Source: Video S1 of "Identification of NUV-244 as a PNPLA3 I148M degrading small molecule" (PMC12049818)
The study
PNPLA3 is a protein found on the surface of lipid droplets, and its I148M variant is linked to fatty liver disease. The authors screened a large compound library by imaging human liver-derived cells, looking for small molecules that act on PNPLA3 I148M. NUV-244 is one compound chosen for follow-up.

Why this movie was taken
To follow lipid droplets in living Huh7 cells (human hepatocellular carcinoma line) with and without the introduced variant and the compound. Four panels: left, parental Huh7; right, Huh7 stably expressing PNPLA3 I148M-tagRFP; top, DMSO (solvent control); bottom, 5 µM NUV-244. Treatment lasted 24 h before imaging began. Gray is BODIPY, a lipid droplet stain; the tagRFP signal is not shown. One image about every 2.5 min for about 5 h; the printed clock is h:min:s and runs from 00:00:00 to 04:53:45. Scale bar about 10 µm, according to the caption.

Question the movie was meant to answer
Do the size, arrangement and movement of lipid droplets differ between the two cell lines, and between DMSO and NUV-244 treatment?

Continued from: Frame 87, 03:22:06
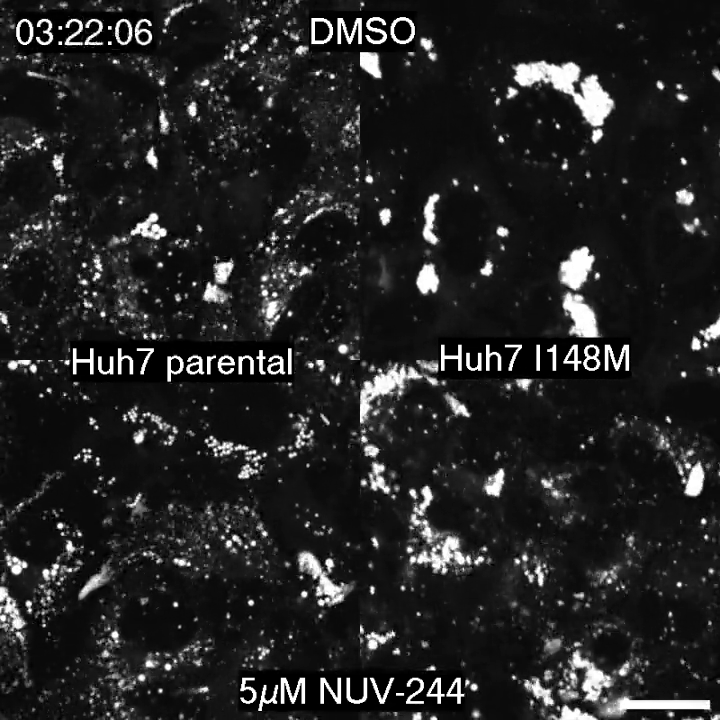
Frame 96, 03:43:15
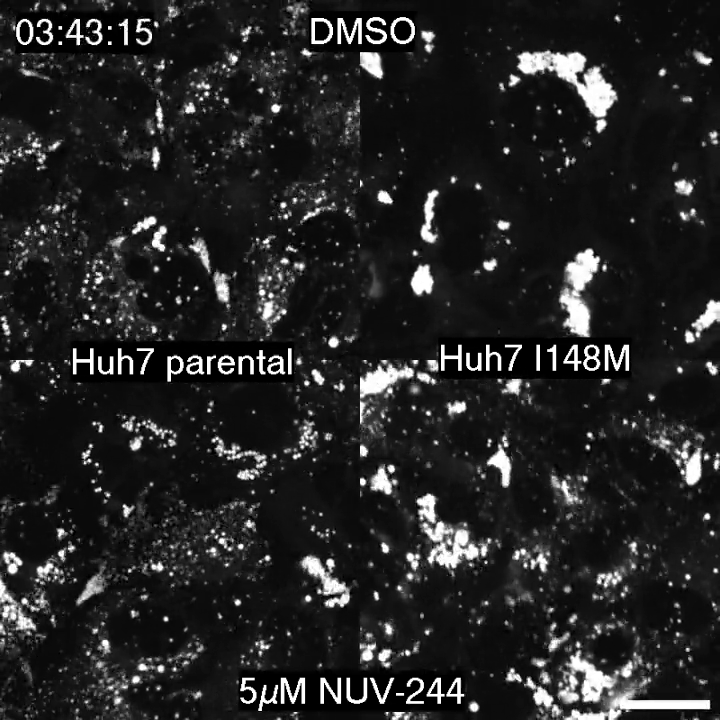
I148M cells in DMSO bring the travelled oval and its neighbour into contact without obvious fusion. Their narrow gap closes almost completely between about 03:34 and 03:43, but a waist and knobbly edges remain. Adhering droplet clusters would look like this, and so would masses pressed together across the membranes of two cells; saturation could still hide local merging. A dark, rounded area with puncta becomes visible beside them, possibly the second nucleus of the divided cell. The arch over the other nucleus barely changes.

I148M cells in NUV-244 keep reshaping small groups. One compact body draws out into a tapered form between about 03:36 and 03:41, while a rod near another nucleus shortens. The bridge to the perinuclear arc now shows separate puncta, favouring a trail of droplets over a continuous membrane sheet. The larger clusters persist, so there is still no net dispersal.

In parental DMSO cells, the two-part body condenses into a rod by about 03:31, then stretches along the nuclear edge and divides into two tapered pieces, probably through cytoskeletal pulling. A nearby cluster opens into short chains. In parental NUV-244 cells, droplets spread into beaded arcs around nuclei, probably guided by the cytoskeleton or confined by the nuclear surface.

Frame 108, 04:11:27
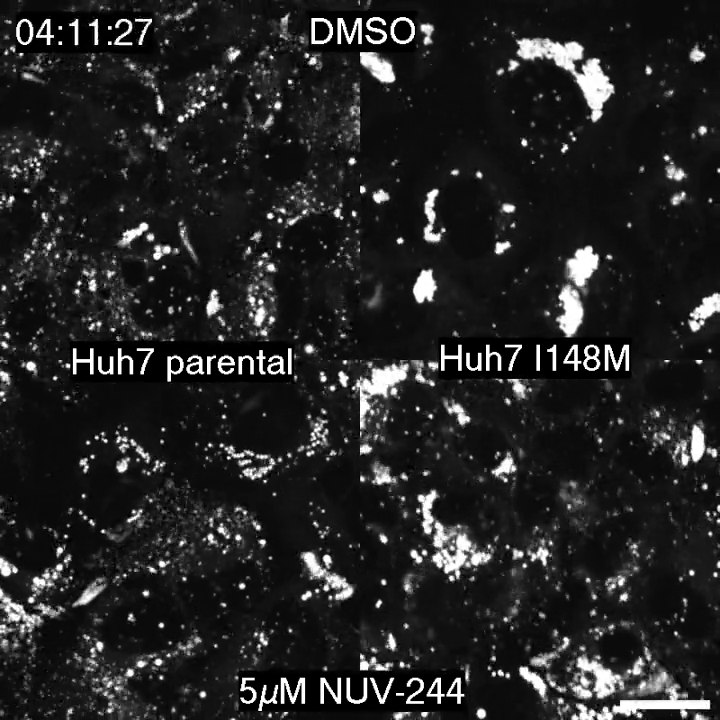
I148M cells in DMSO part the two masses that had just met: they look joined at about 03:57, but by 04:11 the waist between them has narrowed to a faint seam. Reversible contact argues against fusion; weak adhesion between clusters, or membranes of two neighbouring cells, would both allow it. The arch over the nucleus keeps its form, with its outer cleft a little clearer.

In parental NUV-244 cells, a droplet clump below a nucleus opens into several nearly parallel rows by about 04:02, and they persist. Droplets probably line up along cytoskeletal tracks or between ER sheets, though neither is labelled.

I148M cells in NUV-244 keep their granular cluster and its beaded arm, while the tapered body forks and then shortens, and another becomes a smooth spindle. The haze around the large perinuclear cluster probably reflects focus or stained membrane, not lipid release.

In parental DMSO cells, the upper tapered piece briefly reaches the neighbouring droplet chain, detaches and thins into a curved filament. One end of the filament still looks grainy, so it could be closely packed droplets or stained membrane. The lower piece shrinks, possibly partly through defocus.

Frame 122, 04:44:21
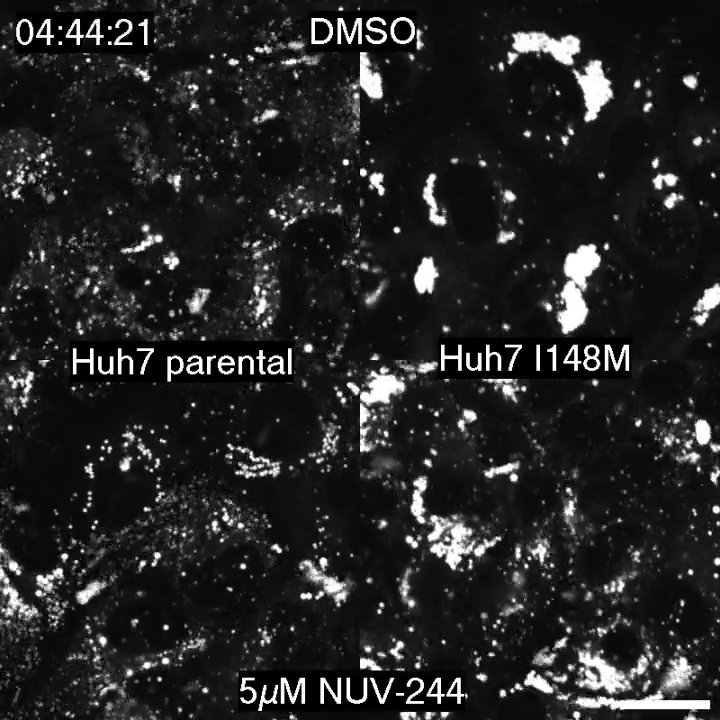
I148M cells in DMSO again loosen a mass without dispersing it. From about 04:20 the thin bridge between the lobes of the arch fades, and by 04:44 the upper and side lobes are almost separate, so the line of the old cleft remained a weak point, although slight dimming may exaggerate the gap. The two masses that met touch more fully at times and keep a narrow waist, still without obvious fusion after about an hour.

I148M cells in NUV-244 keep their granular cluster and beaded arm, while the forked body nearby stretches into a short rod by about 04:32. Small-group remodelling therefore continues within a persistent clustered arrangement.

In parental DMSO cells, the curved filament contracts within five minutes into a compact, grainy body, which then moves about 5 µm away from the nucleus in half an hour without fading. It therefore probably contained droplets that gathered and travelled together, perhaps along microtubules, or moved with a neighbouring cell. The lower piece bends, elongates, then becomes compact, so its shrinkage was not progressive loss.

Parental NUV-244 cells hold their parallel droplet rows for over 40 minutes, suggesting a stable scaffold or confinement, while the spindle becomes shorter and grainier.

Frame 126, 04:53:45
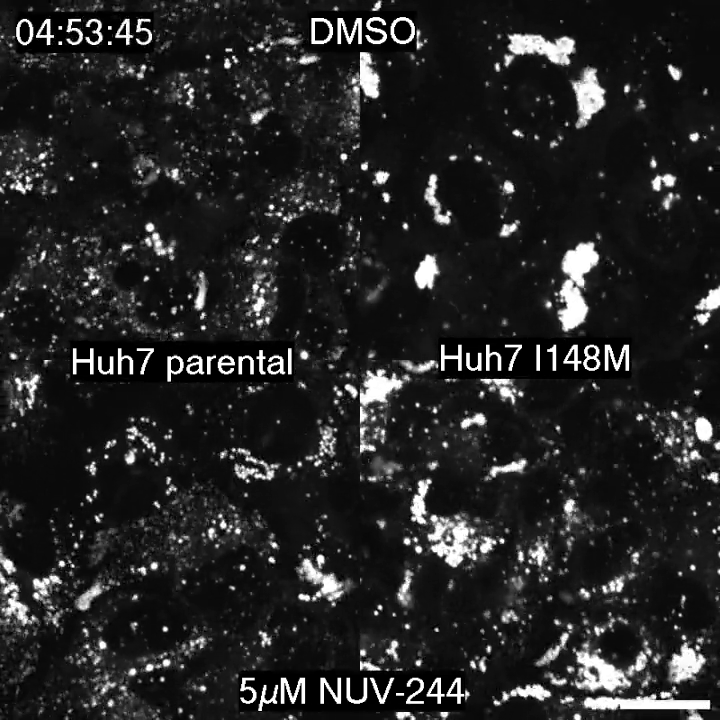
I148M cells in DMSO finally part the largest mass: the arch over the nucleus now shows a clear gap between its upper and side lobes. Both lobes stay at the nuclear edge and remain cohesive, so the mass splits along its old weak boundary rather than dispersing. The side lobe dims and shows internal granules, probably through focus, again favouring packed droplets. The two masses that met still share a narrow waist without obvious fusion.

I148M cells in NUV-244 keep their granular cluster, with separate droplets visible, while its beaded arm shortens and a nearby rod tilts. Parental NUV-244 cells draw the parallel droplet rows into fewer, loop-like strands, so that scaffold or confinement is not fixed. In parental DMSO cells, a thin rod disappears within one image interval, leaving a few droplets, and a compact body elongates.

Over five hours, I148M cells in DMSO keep the most cohesive clusters. NUV-244 is associated with looser, more changeable ones, but clustering persists, and one field per condition cannot establish the mechanism.

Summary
Hepatocytes store neutral lipid in droplets whose surface proteins, including PNPLA3, influence lipid release and probably droplet contacts. The main arrangements were already set at 00:00:00, after 24 h of treatment, and lasted five hours. Parental cells in DMSO kept mostly small, scattered droplets, with small groups gathering and loosening. I148M cells in DMSO held much of their lipid in a few dense, granular masses beside nuclei. These masses deformed slowly: the largest formed a cleft by 01:34, was re-bridged by a thin strand at about 02:25 while the outer cleft stayed open, and split into two cohesive lobes by 04:53. One I148M cell in DMSO probably divided: its nucleus lost its outline from about 01:27 and it became two bodies by 02:28. Its oval mass travelled 4-5 µm with one half, then touched a neighbouring mass by 03:43 without obvious fusion. I148M cells in NUV-244 had looser clusters with more droplets between them; small groups gathered and opened, most clearly from 02:09 to 02:44, but large clusters persisted. Parental cells in NUV-244 stayed mostly dispersed, with chains, some larger groups later on and, from about 04:02, parallel rows. No panel showed convincing net lipid loss; the oval's long dimming reversed with focus.

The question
The movie answers partly. Arrangement differs most clearly: bodies larger than 4 µm² hold about 73-86% of the bright stained area in I148M cells in DMSO, 37-65% in I148M cells in NUV-244, and under 40% in parental cells. Movement differs too: after 19 minutes, the brightest regions still overlap by 0.44 in I148M cells in DMSO, 0.26 in I148M cells in NUV-244 and 0.17 in both parental panels, although large masses overlap more readily than small droplets. In parental cells, no consistent compound effect on movement stands out. Droplet size remains unresolved because saturation and crowding hide boundaries. Focus drift, one field per condition, no pretreatment images and no wild-type PNPLA3 line prevent attributing the differences firmly to the variant or compound.

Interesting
1. The largest I148M mass parts, reconnects and parts again without dispersing, suggesting reversible adhesion between subclusters. I am fairly confident of the cohesion, less so of its cause. In other hepatoma cells the variant increases droplet-Golgi contacts [PMC11067037], which might help hold droplets near nuclei. Contact between the oval and its neighbour is weaker evidence, because they may lie in different cells. Electron microscopy, a Golgi marker, nocodazole and PNPLA3 depletion would test this.

2. Puncta over several nuclei keep their pattern: over one parental DMSO nucleus the same constellation persists for nearly five hours while cytoplasmic droplets reshuffle. They are probably nuclear droplets, which form in Huh7 cells [PMC6349838], or droplets fixed to the envelope. In the probably dividing I148M cell, such puncta scattered as the nuclear outline vanished. Confocal stacks with lamin and DNA markers would decide both points.

3. BODIPY-stained spindles, rods and ribbons form and disappear in both lines, sometimes within minutes. They could be droplets drawn along the cytoskeleton, folded membrane or cell edges. One parental filament contracted into a grainy body that moved about 5 µm, favouring droplets there. Perilipin-2, ER and plasma-membrane markers in faster z-stacks would distinguish these.

